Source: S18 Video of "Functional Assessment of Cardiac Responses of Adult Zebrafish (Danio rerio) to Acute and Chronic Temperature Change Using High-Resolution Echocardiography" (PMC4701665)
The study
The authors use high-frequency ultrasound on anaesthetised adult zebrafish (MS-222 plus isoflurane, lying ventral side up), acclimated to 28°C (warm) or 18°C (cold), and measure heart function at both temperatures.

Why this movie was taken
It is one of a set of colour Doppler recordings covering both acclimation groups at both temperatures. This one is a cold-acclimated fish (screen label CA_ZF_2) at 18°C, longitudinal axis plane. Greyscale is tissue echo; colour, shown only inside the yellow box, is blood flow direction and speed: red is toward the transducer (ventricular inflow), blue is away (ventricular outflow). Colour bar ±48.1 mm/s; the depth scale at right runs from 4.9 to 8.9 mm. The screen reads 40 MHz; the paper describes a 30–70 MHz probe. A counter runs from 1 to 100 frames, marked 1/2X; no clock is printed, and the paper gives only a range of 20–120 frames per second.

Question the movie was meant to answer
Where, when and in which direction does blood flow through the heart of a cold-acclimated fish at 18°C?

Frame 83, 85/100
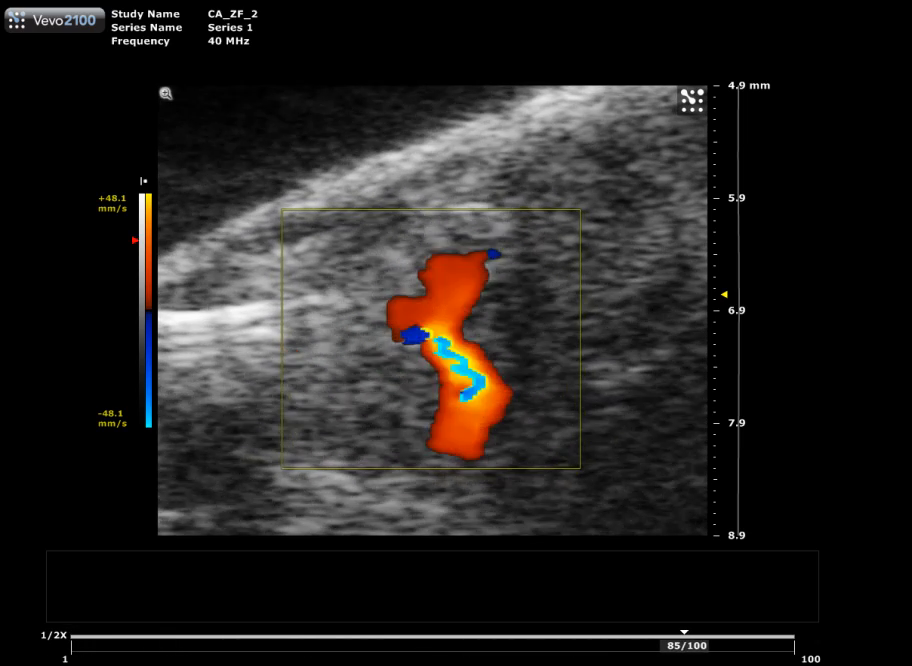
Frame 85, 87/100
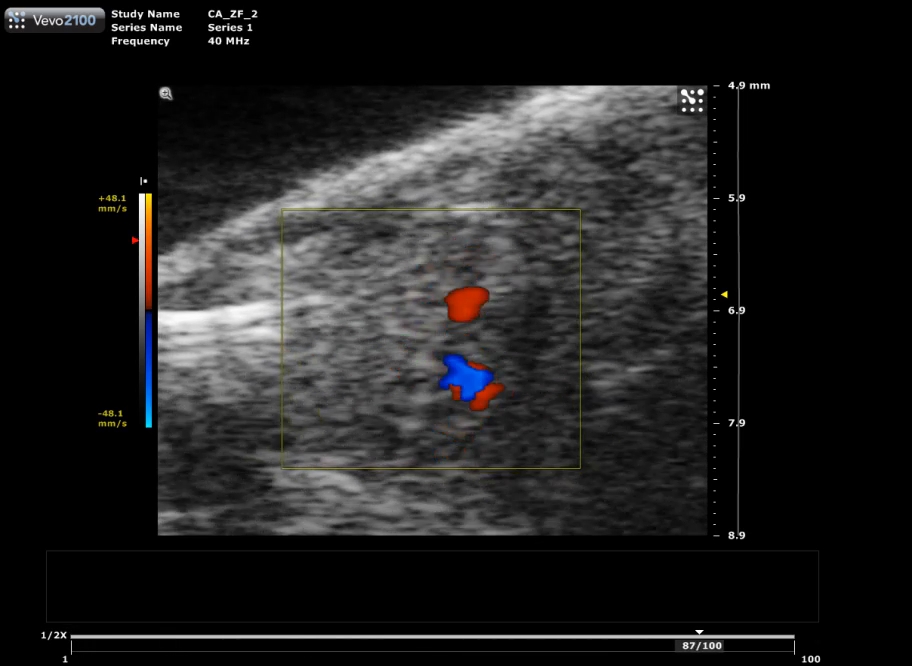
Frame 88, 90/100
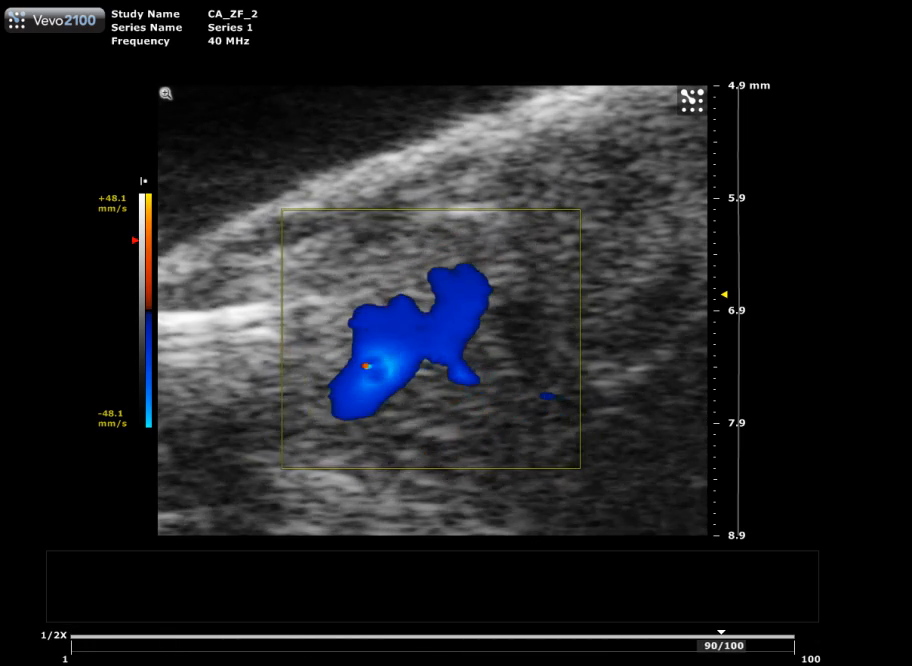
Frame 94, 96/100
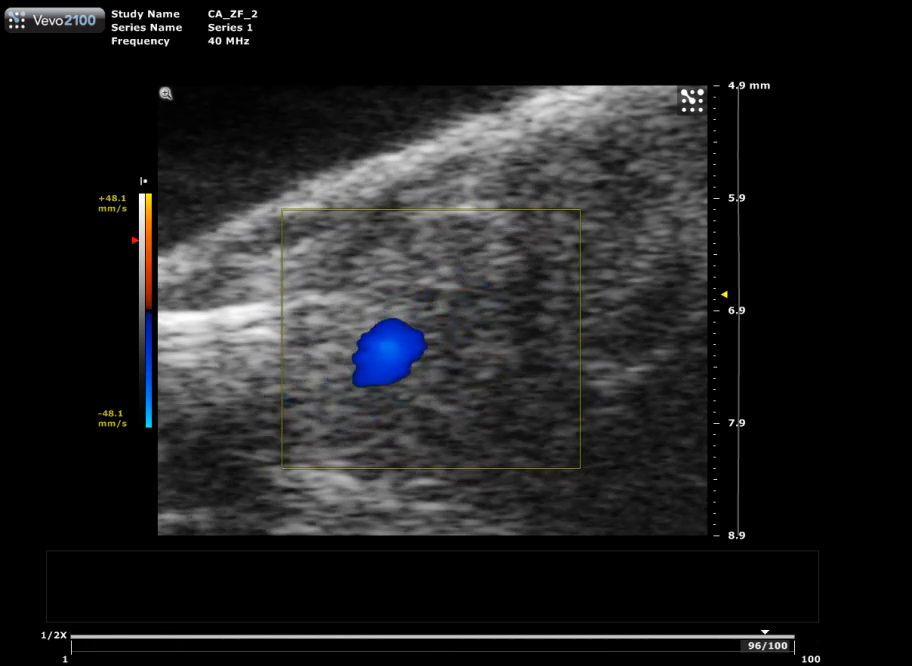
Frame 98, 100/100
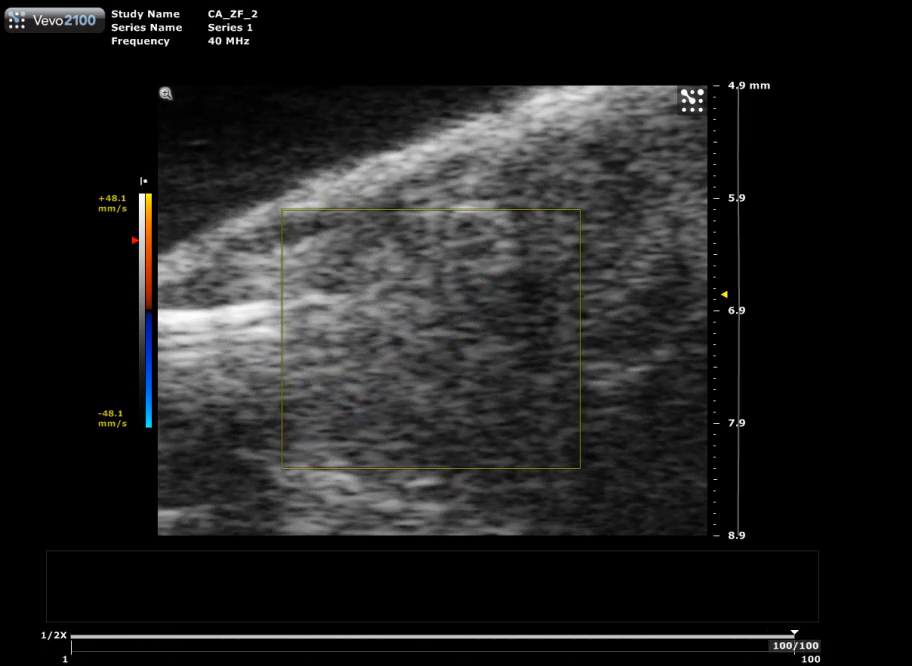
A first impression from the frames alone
Inlet flow reverses earlier, but ejection does not start earlier, in the last beat. Seen: three counter frames before comparable early ejection (clock 23 and 87), the inlet still carried inflow in the second beat, but most of it had already reversed in the fifth. Reversal then lasted from clock 87 to 89, against about one frame before ejection in the second beat. Simple sampling drift should shift both events the same way. Yet clock 90, with an inlet spur and a barely wrapping core, looks earlier in ejection than clock 26. Inference: the gap between the end of atrial push and ventricular ejection widened slightly, leaving time for pre-systolic backflow driven by atrial relaxation. Leaflets swinging toward the atrium could give the same signal. It rests on one beat at coarse frame spacing.

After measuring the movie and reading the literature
Brief backflow before heartbeat, sampled coarsely
In one cold zebrafish the ultrasound signal at the heart's inlet runs backwards briefly before all five ejections recorded, earliest and fastest in the last, but too few frames were taken to show that the heart's timing changed.

The tests that would settle the cause (ECG, pulsed-wave Doppler of this fish, leaflet imaging) do not exist here. What follows concerns five beats of one fish.

In this heart the atrium sends a short red jet through the inlet, then the ventricle empties as a blue stream. The first reader saw the inlet turn blue earlier in the fifth beat than in the second, with ejection at the same point, and proposed a longer gap between atrial and ventricular contraction.

The basic difference is real in the pixels. Clocks 26 and 90 show nearly equal ejection (12,671 and 13,347 blue pixels). Three counters earlier the inlet averages +6 mm/s in beat two and -11 in beat five. The blue is not wrapped forward flow: 0 of 574 border pairs span the velocity limit, while the same test flags true wrapping at peak inflow.

It is less special than claimed. A mainly reversed inlet precedes outlet signal in 5 of 5 beats. Beat one, at the same time before ejection, also has an inlet mixed red and blue, so early reversed pixels occur in 2 of 5 beats and net early reversal in 1 of 5. Its duration is two frames against one, or three against two, depending on whether frames with first outlet signal are counted.

Timing marks disagree. From reversal to ejection, beat five is longest (3.0 frames; others 2.4-2.9), as the reader says. From inflow onset, or from inflow decline, it is shortest (5.5 against 6.1-6.3; 3.1 against 3.9-4.4). Each mark is uncertain by up to half a frame or more, so neither widening nor narrowing is shown. Atrial relaxation as the driver is untested.

The reading I favour, at about 55%, is a presystolic reversal or closing signal sampled coarsely with small beat variation. The paper's trace at 18C shows a narrow negative spike after the atrial wave in 2 of 2 beats of another fish, shorter than the roughly 39 ms frame inferred from the group's beat length. Three results count against it. Reversal here lasts two to three frames in beat five, without the silent gap of that trace. A smooth sign change shifted in time does not fit all beats. And 0 of 8 beats viewed in three other 18C movies show a reversed inlet; the 28C movie was not interpretable. So I do not extend the claim beyond this fish.

Retrograde colour at this valve is already described as common in adult zebrafish (PMC12686566). What remains new is small: its timing before ejection and its variation over five beats.

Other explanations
A. Reader: the gap between atrial push and ejection widened, and atrial relaxation drove backflow. For: reversal-to-ejection longest in beat 5 (1 of 5; 3.04 and 2.77 frames, beat 1 next among complete beats at 2.72 and 2.51), though using reversal as the end of the push is partly circular. Against: inflow onset-to-ejection and inflow fall-to-ejection both shortest in beat 5 (5.48; 3.13). Drive by atrial relaxation untested. About 12%.
B. Real beat variation of another sort: atrial wave slightly late relative to ejection, ending abruptly with stronger reversal. Fits onset-to-reversal (2.44 frames vs 3.65, 3.64, 3.38), near the sampling limit, one beat. About 20%.
C. Leaflet or wall motion coloured as flow: cannot be separated from blood here; it is an alternative source of the signal under any timing account, so it gets no separate share.
D. Aliased forward flow at clock 87: rejected by the border test (0 of 574 pairs). About 3%.
E. Display persistence leaving weak red in beats 2-4: settings not given, untested. About 10%.

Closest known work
Nearest opened: PMC12686566 (passages). Colour Doppler in young and aged adult zebrafish; regurgitation common in both, more at the AV than the bulbar valve, judged by opposite colour at the same site. Same: retrograde AV colour in ordinary adults. Left as new: its position between the A wave and ejection and its variation over five beats in one fish at 18C; the passages read do not address these.
PMC4701665 (opened; source): Fig 3B spike after the A wave, another fish, no beat comparison.
PMC2773122 (opened, passages): retrograde AV flow in embryos before valves form, its fraction changed by heart rate. Differs: valveless stage.
PMC8680153 (opened): human diastolic mitral regurgitation with AV block. Differs: conduction disease, not shown here.
PMC5278526, PMC4390243, PMC6527763: openings of abstracts only, not checked for this feature.

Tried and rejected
Aliased forward flow (rejected). Missing or duplicated frames as the cause (counters 35, 69 and the last frame lie outside 23-26 and 85-90). Rigid sampling shift of one smooth sign change (does not fit). Automatic counter reading (failed; replaced by the printed counter). My own first statement that beat 2 plainly has two reversed frames against the reader's one: withdrawn as rule-dependent. Colour areas in the other movies were counted, but inlet timing there was judged by eye only.

